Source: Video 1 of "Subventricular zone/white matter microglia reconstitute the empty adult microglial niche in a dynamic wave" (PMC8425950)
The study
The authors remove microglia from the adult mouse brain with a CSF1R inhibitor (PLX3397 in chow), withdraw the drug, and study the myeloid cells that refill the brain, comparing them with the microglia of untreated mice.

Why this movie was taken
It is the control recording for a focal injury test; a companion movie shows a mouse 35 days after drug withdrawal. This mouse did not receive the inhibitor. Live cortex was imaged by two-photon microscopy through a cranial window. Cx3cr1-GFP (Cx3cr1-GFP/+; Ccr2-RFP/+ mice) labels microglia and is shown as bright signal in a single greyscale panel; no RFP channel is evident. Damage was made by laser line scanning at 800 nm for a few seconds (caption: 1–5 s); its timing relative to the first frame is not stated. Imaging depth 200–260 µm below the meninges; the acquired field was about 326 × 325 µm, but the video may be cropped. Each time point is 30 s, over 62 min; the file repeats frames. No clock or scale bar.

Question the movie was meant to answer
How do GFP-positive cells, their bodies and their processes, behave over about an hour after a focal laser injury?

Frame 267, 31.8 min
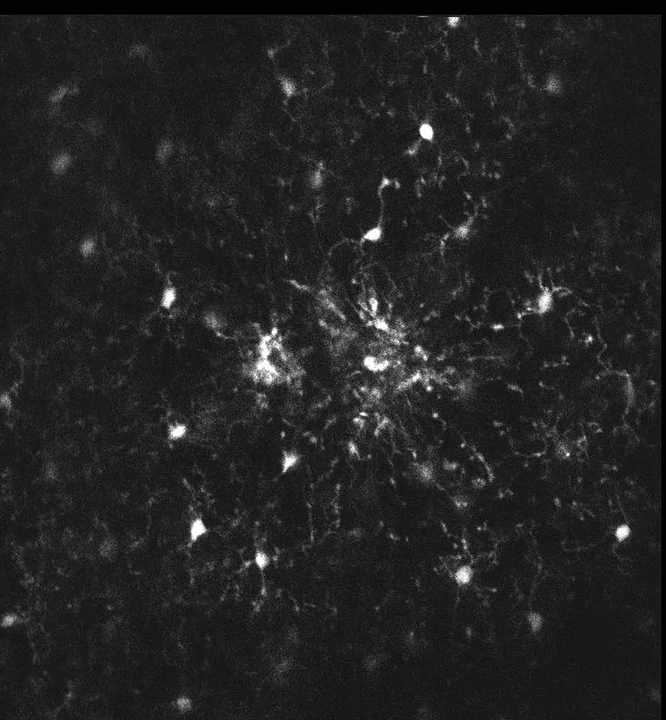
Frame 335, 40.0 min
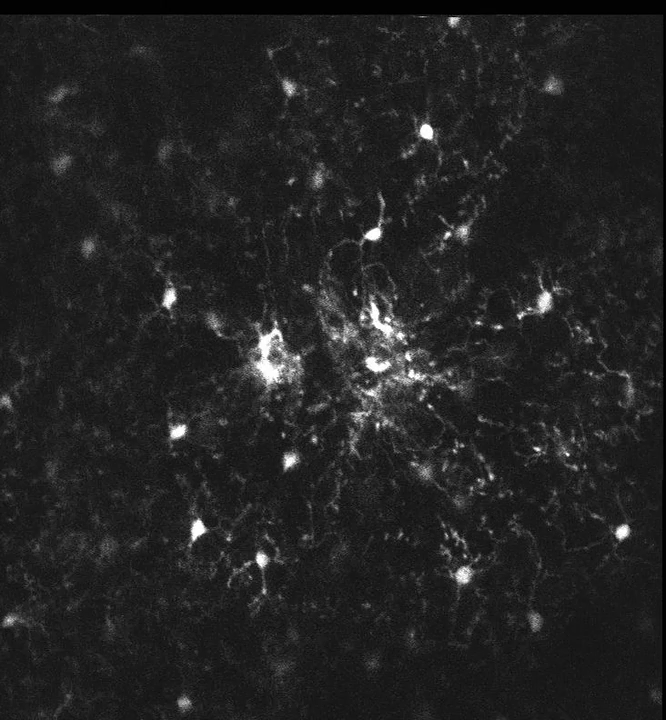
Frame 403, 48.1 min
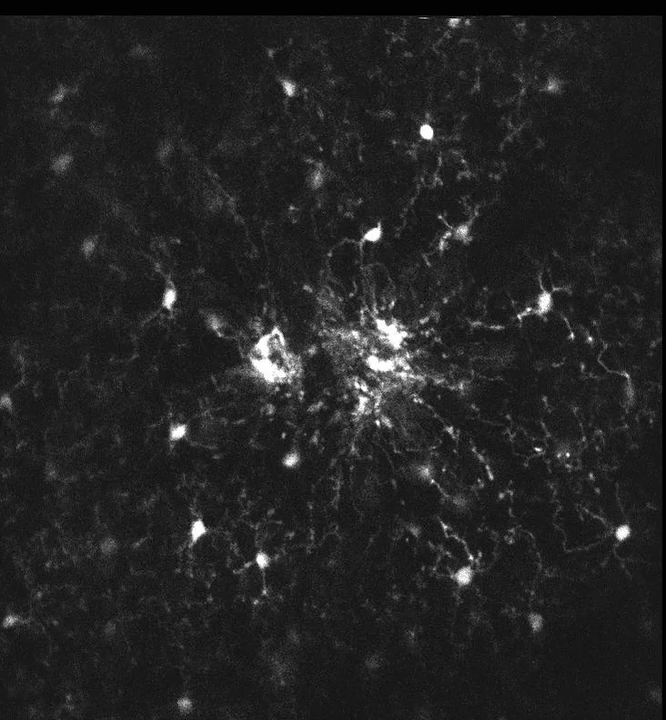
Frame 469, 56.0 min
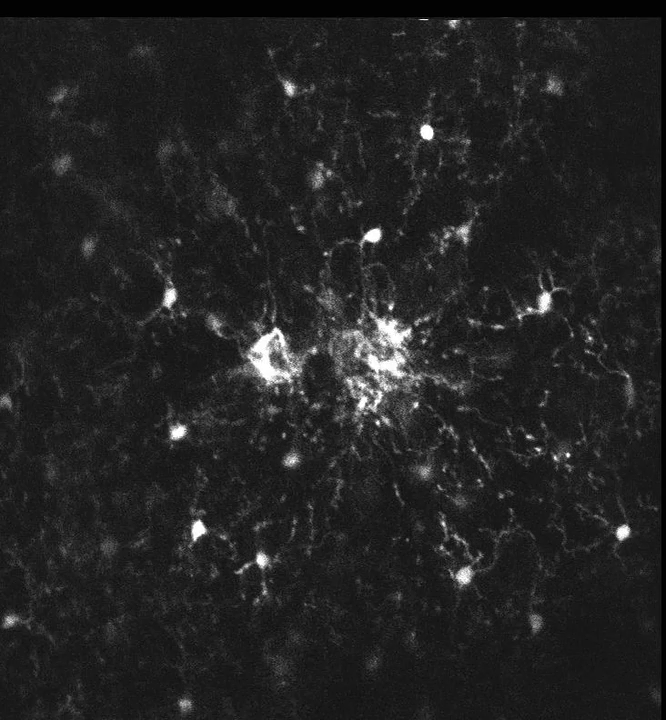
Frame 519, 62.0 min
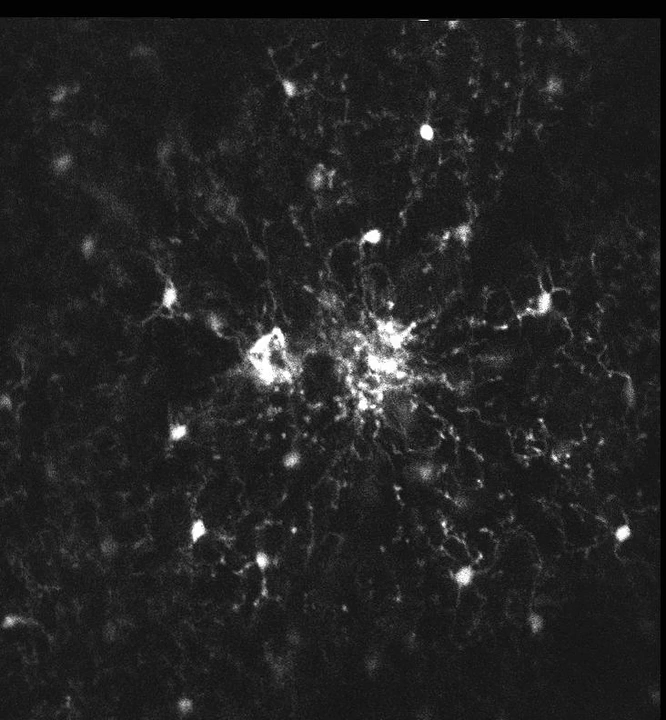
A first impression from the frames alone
One-sided dismantling of a responding microglia's arbor, long after the process front has closed. The fine far-side twigs disappear by about 28-30 min. The whole far-side trunk then shortens from about 36 min to a nub by 46-48 min and is almost gone by 56 min, while the soma stays fixed and sharp and the wound-facing branches persist. The estimated retraction speed (about 2 µm/min) is close to the earlier inward speed of the process front, and the loss begins about 15 min after closure. Inference: the cell may be reallocating limited membrane and cytoskeleton, or establishing a rear as an early step toward migration. Ordinary surveillance turnover would not be expected to remove one side for this long without regrowth.

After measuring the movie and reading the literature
A wound-responding microglia pulls in its back arm
After a small laser wound in living mouse brain, one microglial cell that had sent arms into the wound reeled in the thick arm pointing the other way, tip first, until only a round back was left; 3 of 8 countable nearby cells lost an outward arm, which is not clearly more than chance.

The test that a wound-driven cause needs came out negative. Near the wound, 3 of 10 far-side stems and 2 of 9 wound-facing stems were lost (p 1.0), and 3 of 15 far-side stems were lost in distant cells (p 0.65). Far-side signal also had no relation to distance in either movie. The counts are small, and no uninjured movie exists. So what follows is firm for one cell and open for its cause.

That cell sits just above the wound, whose process front closes at about 12 min. It has a long trunk pointing away and branches reaching into the wound. From about 18 min the far process shortens slowly, 1.8 px/min, to a stub about 65 px long with a swollen tip. At 36 min the trunk itself shortens at a steady 5.0 px/min (about 2.3-2.5 µm/min, R2 0.988); it is a nub by 45 min and nearly gone by 56 min. Signal in its former territory falls about 20-fold without regrowth within the movie. Wound-facing stems stay visible. The soma profile rounds and grows by about a quarter.

Tilting out of focus is unlikely here: the trunk stays bright to a blunt moving tip, the soma edge stays sharp, and off-plane somata share no trend. The first reader's timing needs correcting: loss begins about 5 min after closure, the trunk collapse about 24 min after.

Among 8 wound-adjacent cells with a detectable far stem in the two movies, 3 lost one, and all 3 kept their detected wound-facing stem. One of them, in the repopulated mouse, is visibly left with only wound-facing arms, but its soma dims or moves, so focus is less secure. A cell right of the wound keeps its far spikes.

The best reading for the target is front-rear polarisation of a committed responder (about 65%), with chance turnover the main rival (about 25%). Reallocation of material and preparation for migration are untested: no marker, near-saturated soma, movie ends at an hour.

The source paper measures wound-area intensity and baseline motility and does not mention this. It is in print elsewhere: in vivo, migrating microglia form a leading process while retracting the others; in slices, away-facing processes retract on ATP or Aβ. What is left is minute-scale kinetics and a possible delayed trunk step, in one cell.

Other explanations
1. Ordinary branch turnover that happened to fall on the far side (about 25%). For: stem loss near the wound is not directional (3/10 far, 2/9 wound-facing) and not enriched over distant cells (3/15); no uninjured movie exists. Against: in the target a whole thick trunk goes, over many minutes, with no regrowth, while wound-side stems stay. Small counts give little power either way.

2. Trunk tilting out of plane or focus drift (about 5% for the target). Against: the trunk stays bright to a moving blunt tip, soma sharpness is constant, off-plane somata show no common trend. For: 20 planes at 3 µm were acquired but whether the video is a projection is not stated. For the Video 2 cell this rival is stronger because its soma dims or moves.

3. Photodamage or bleaching of this cell (under 3%). Against: soma and wound-side branches do not dim or bleb.

4. Competition with the neighbour at (131,427), whose process grows toward the wound past the vacated area. Possible contributor; not tested.

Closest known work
Nearest: PMC13476746 (Glia 2026, passages opened). In vivo cortical laser lesion, Cx3cr1-GFP: in the first hours migrating microglia form a leading process 'while simultaneously retracting the other processes'; sessile cells keep their branches. Same: tissue, reporter, injury, polarity, heterogeneity. Differs: sampled every 3-4 h; its supplementary figure S4 was not opened.

PMC13296839 (Glia 2026, passages opened): in slices, processes facing away from an ATP pipette or Aβ42 retract into the soma, called a 'more novel observation', with the same membrane-redistribution idea. Differs: slice, ATP/Aβ, retraction on a timescale similar to extension; here the trunk goes at 36-45 min, after closure.

PMC9674339 (zebrafish, passages opened): thick branches retract at 3.61 ± 0.82 µm/min, same order; centrosome moves into one branch.

PMC4424843 (passages opened): tracks only injury-directed process ends.

Left as new: minute-scale kinetics in vivo and the two-stage timing, in one cell.

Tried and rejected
- Connected-threshold trunk length: broke at thin spots before 38 min; replaced by the gap-tolerant trace.
- Path traces of control spikes and of the Video 2 far process: unreliable (seed missed the right cell; threshold merged with soma); replaced by ROI signal and inspection.
- Survey of far-side signal by distance: includes wound-rim blobs; negative in the main movie, positive in Video 2 only with a post hoc cutoff.
- Stem-by-stem count with the target as positive control: detects the target (38 to 0), finds no directional or distance enrichment; small numbers, automatic detection.
- Soma area as a measure of absorbed material: saturated, qualitative only.
- First reader's '15 min after closure': measured gaps are about 5 min (outer part) and about 24 min (trunk).

